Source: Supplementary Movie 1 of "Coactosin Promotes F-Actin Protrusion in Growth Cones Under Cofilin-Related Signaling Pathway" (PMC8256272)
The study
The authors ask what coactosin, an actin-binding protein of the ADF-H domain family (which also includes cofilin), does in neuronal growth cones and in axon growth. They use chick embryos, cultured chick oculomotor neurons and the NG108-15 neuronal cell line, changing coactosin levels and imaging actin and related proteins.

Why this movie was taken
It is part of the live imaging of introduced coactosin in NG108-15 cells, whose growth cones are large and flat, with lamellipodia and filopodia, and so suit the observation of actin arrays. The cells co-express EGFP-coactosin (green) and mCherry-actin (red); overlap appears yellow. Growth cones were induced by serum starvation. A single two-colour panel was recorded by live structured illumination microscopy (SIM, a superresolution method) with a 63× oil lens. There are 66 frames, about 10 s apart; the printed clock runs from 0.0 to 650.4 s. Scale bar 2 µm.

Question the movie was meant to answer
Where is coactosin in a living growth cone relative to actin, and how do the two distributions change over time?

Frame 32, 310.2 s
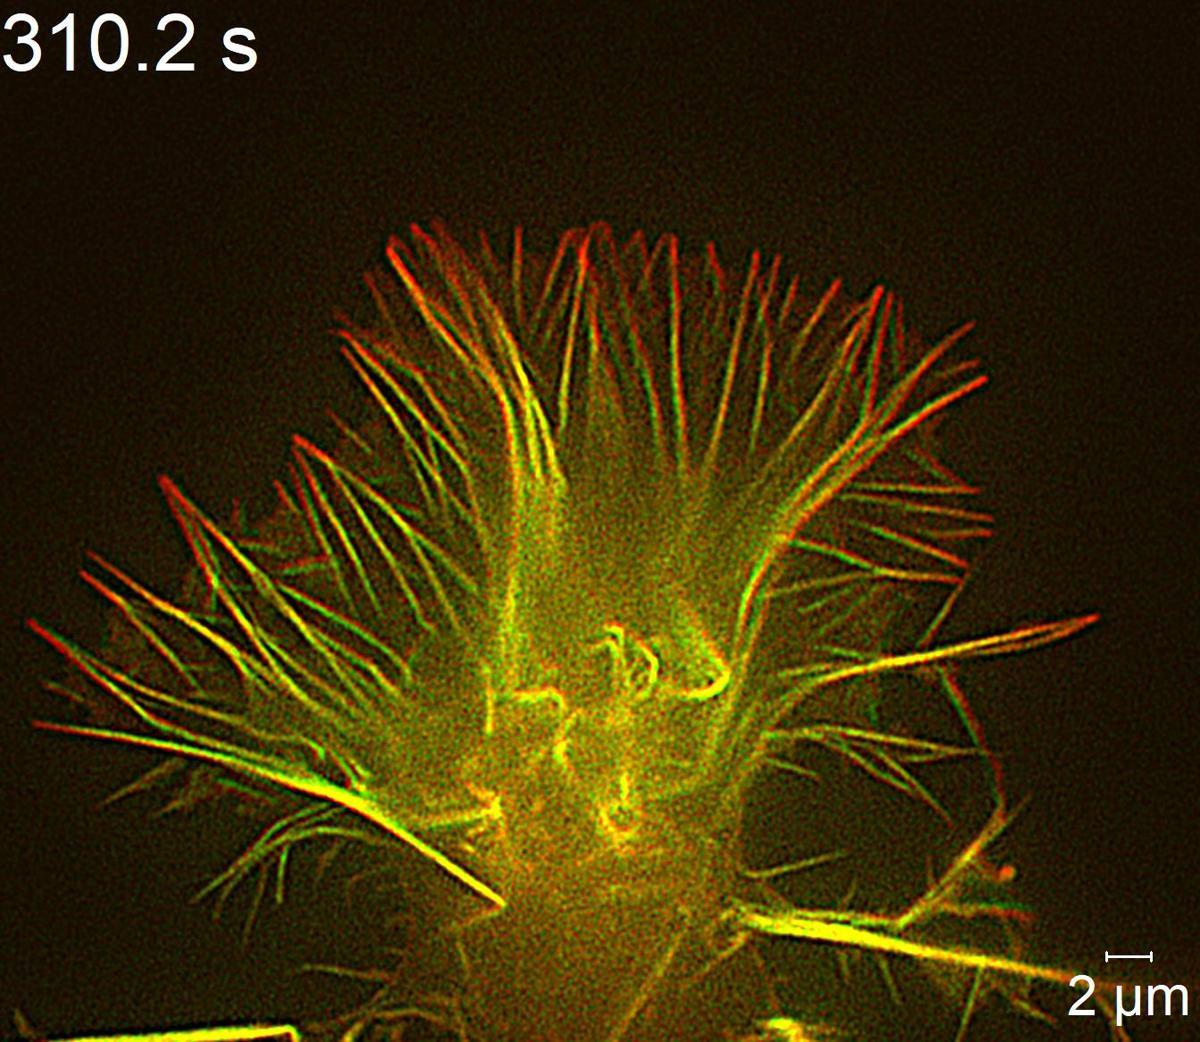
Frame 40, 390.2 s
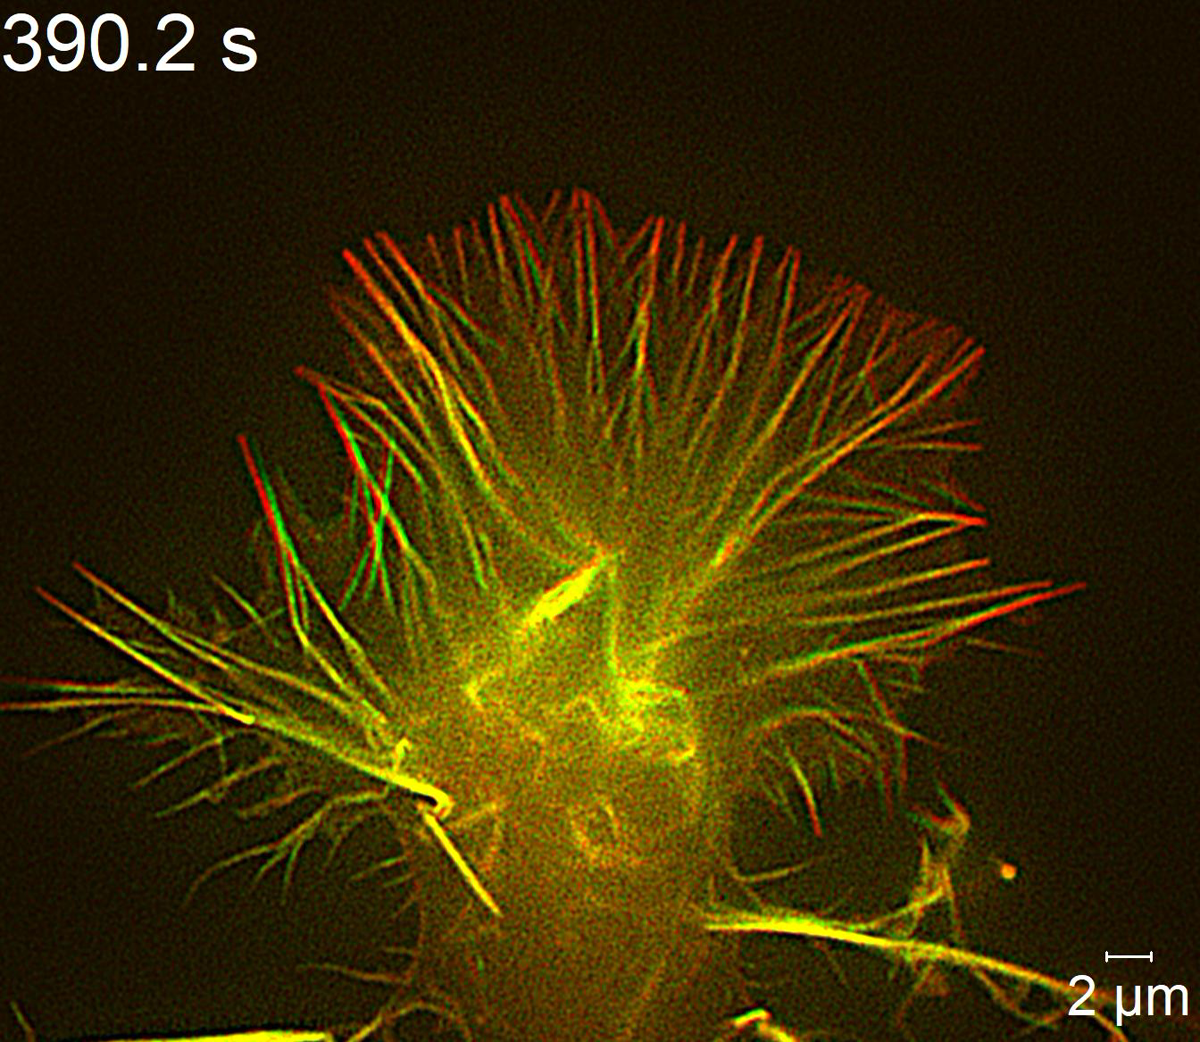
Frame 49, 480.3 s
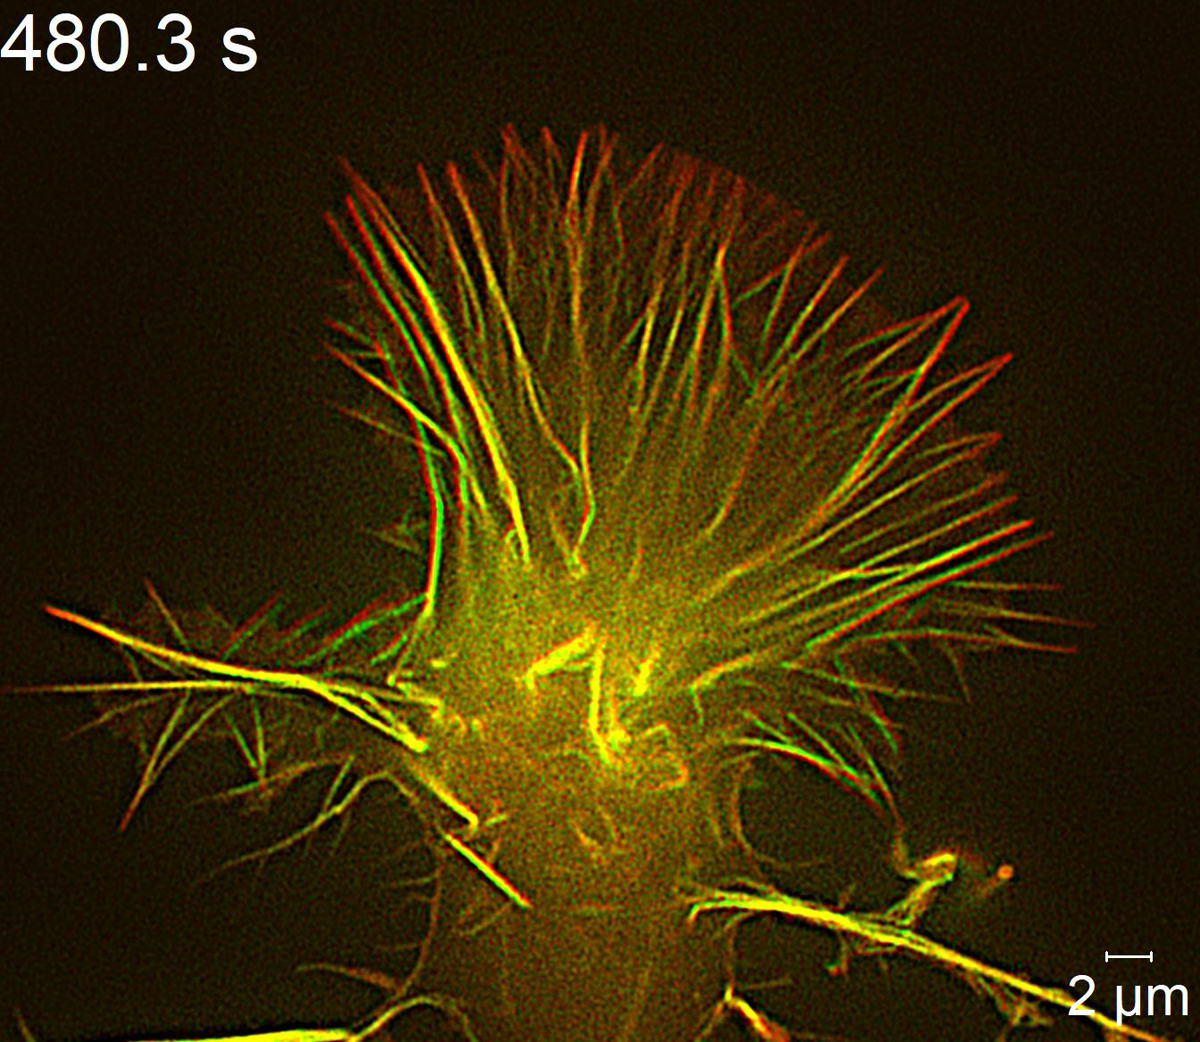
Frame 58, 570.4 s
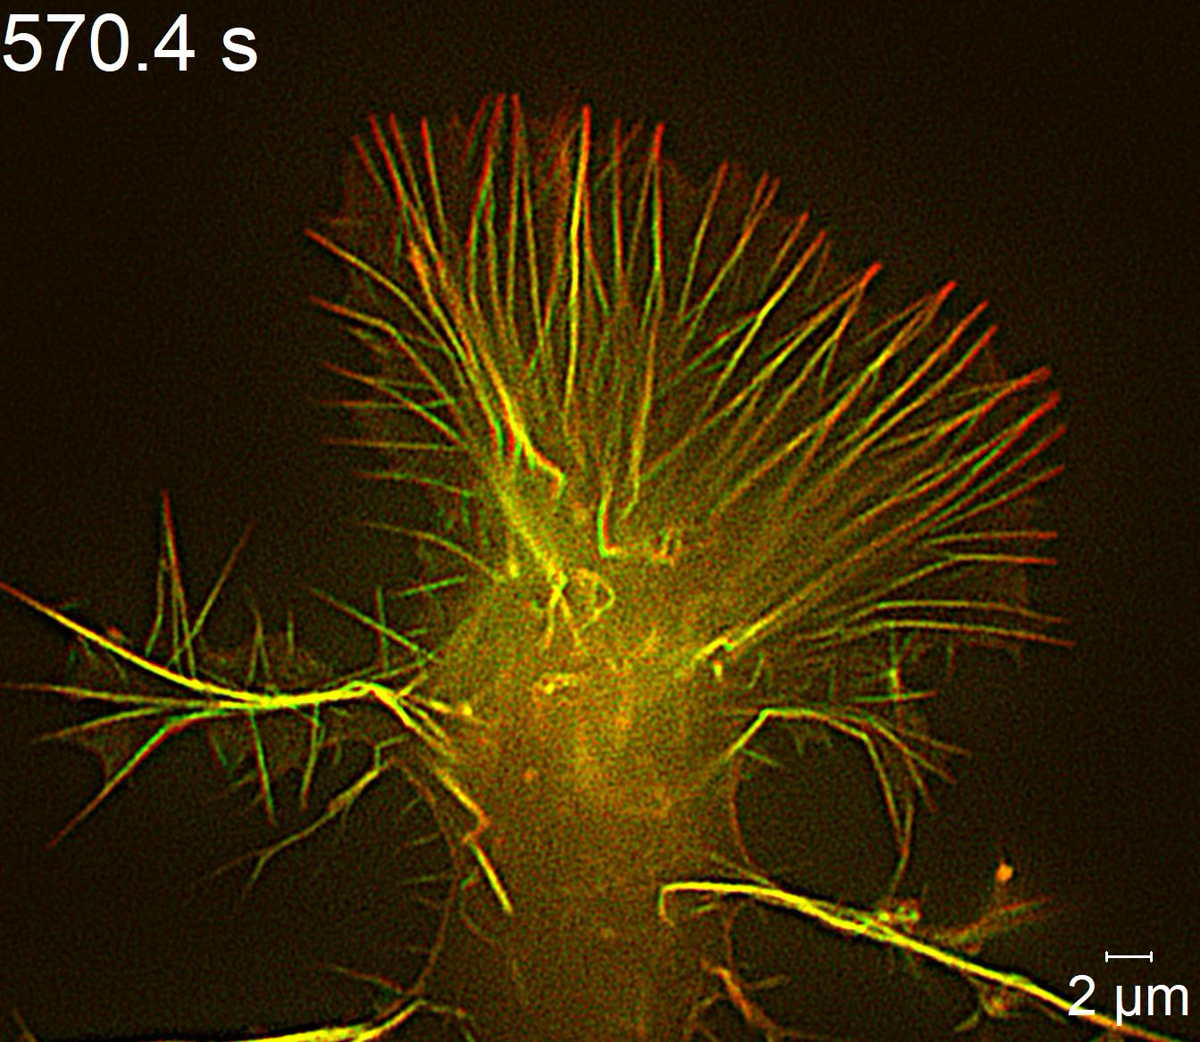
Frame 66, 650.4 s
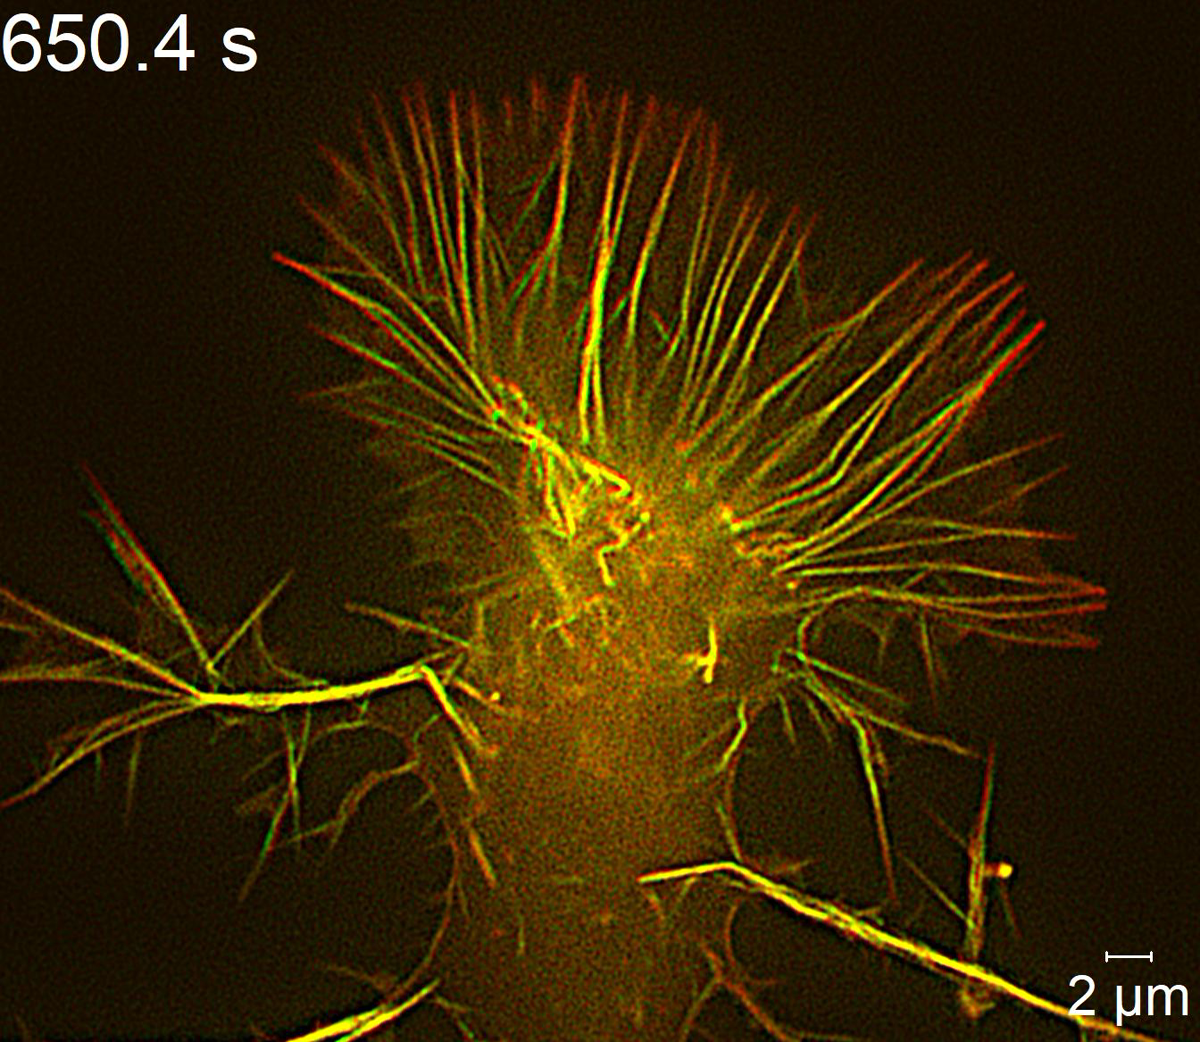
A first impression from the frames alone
Old isolated actin remnants become mCherry-actin-dominated before they vanish. Seen: the ring left by the first knot, the polygonal loop beside the upright rod and the final curl keep mCherry-actin after EGFP-coactosin has become faint, while newly arrived tangles nearby still carry both. Known: a human coactosin-like protein can compete with cofilin for filaments in vitro. Inference: coactosin may leave before final disassembly and open filaments to cofilin. With the poor tips, this would make coactosin a marker of middle-aged actin. Bleached EGFP that is not replaced on non-exchanging remnants is the main alternative, and would itself imply slow exchange.

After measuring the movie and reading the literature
Old actin scraps lose coactosin signal before actin
In one growth cone, five of six fading actin scraps lost their green coactosin signal faster than their red actin signal, but bleached green tag that is not replaced, or a focus change, could produce much of this.

The cause cannot be settled here: the deciding tests (varied exposure interval, photobleaching of a remnant, swapped fluorophores, a cofilin marker) cannot be run on this material, and everything rests on one growth cone.

As the growth cone advances, bundles swept back from the edge crumple in its centre, detach, and fade over minutes. The first reader saw these remnants turn red, meaning coactosin fades before actin. The overlay alone misleads, because the whole cell loses green and its haze reddens. I therefore measured how far each structure stands out from its flanks in each colour.

The green/red ratio fell in five of six central remnants; the sixth, an early arc, was inconclusive. Ring and loop are the firm cases: steady falls, 1.06 to 0.68 and 1.08 to 0.65, surviving every choice of outline and ending redder than most structures of equal brightness. The second knot and upright rod fall too, but not when outlines are drawn from green alone. The oblique rod starts rich in coactosin and ends merely ordinary. A new left-hand tangle stayed flat; a new right-hand one was uncertain, having fallen under one method and not under another. Artificial rings of fixed ratio show no comparable fall when dimmed. So the trend is partly confirmed and 'mCherry-dominated' is too strong as a general statement.

Bleached EGFP that is not replaced is my leading account. At the start of the movie the whole cell loses green relative to red at 0.020-0.022 per frame, about the average rate of most remnants. A detached side stub that scarcely dissolves also loses green; an attached bundle does not. Against it, knot, rod, oblique rod and stub hold steady until mid-track and only then drop, which simple bleaching does not predict. Late release of coactosin would fit. So might focus, since the rod and oblique rod drop around blurred frames, although the left tangle does not. Cofilin was not imaged.

The other two movies are single grey panels, and Video_3 is this same cell mirrored and rotated.

I found nothing on central remnants or the ratio over time in the paper's text or Figures 3-5. The nearest published case that I opened is the switch from fascin-linked to cofilin-decorated actin at filopodial bases (PMC9068697). What would be new is earlier loss of coactosin on detached remnants, if it proves real.

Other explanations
1. Coactosin leaves ageing filaments before they dissolve, about 30%. For: 5 of 6 remnants, plateau then drop in three, a flat new tangle in the same frames. Against: bleaching suffices for the average rate in most; the slowly dissolving stub also loses green. Opening filaments to cofilin is wholly untested; COTL1-cofilin competition is known in vitro (PMC3890291).
2. Optics or measurement, about 20%: remnants leave the focal plane and green loses structured-illumination contrast sooner. For: the rod and oblique rod drop around the blurred frames 54-58; the knot and rod fail the green-only mask. Against: the left tangle stays flat through those frames; ring and loop fall before them; wavelength alone predicts about 1.4-fold faster log loss (my estimate), against 1.6-3-fold (log rates).
3. Haze or proximal position: under 5% as a full account; haze exaggerates the overlay, but local contrast removes it.
4. Late mCherry-actin incorporation: unlikely, since red contrast falls too. A mixture of 1, 2 and bleaching is quite possible.

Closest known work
Nearest opened: PMC9068697 (passages): in growth-cone filopodia, fascin-linked actin switches toward the base to cofilin-decorated actin that largely excludes fascin, with kinking and collapse. Same: bundle composition changes before breakdown in growth cones. Differs: fascin and cofilin, not coactosin; filopodial base, not detached central remnants.
PMC3890291 (passages opened): COTL1 competes with cofilin for F-actin and protects it. Same: proposed mechanism. Differs: T cells and in vitro; no late loss in the passages read.
PMC8256272 (source, opened): co-localisation and distal position.
Abstract only: PMC3281045 (actin turnover in growth cones), PMC4161475 (Entamoeba coactosin stabilises filaments), PMC10949937 (fascin bundling slows cofilin).
Left as new, if real: earlier loss of coactosin than actin signal on detached central remnants. None of my ten or so searches found this in print.

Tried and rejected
Raw overlay colour as evidence: rejected, cytoplasmic haze reddens throughout. Noise-floor bias: blank shaft read 0.82 with same-frame masks, so masks were redrawn from neighbouring frames, where blank contrast is 2-8 units. Dimness and position as causes: not supported. Late whole-cell decline (-0.004) first seemed to exclude bleaching; the early rate (-0.02) reverses that, and the plateau-then-drop courses weaken simple bleaching again. Video_3 as a repeat: rejected, same cell. Checks returned nothing and were rerun lighter.

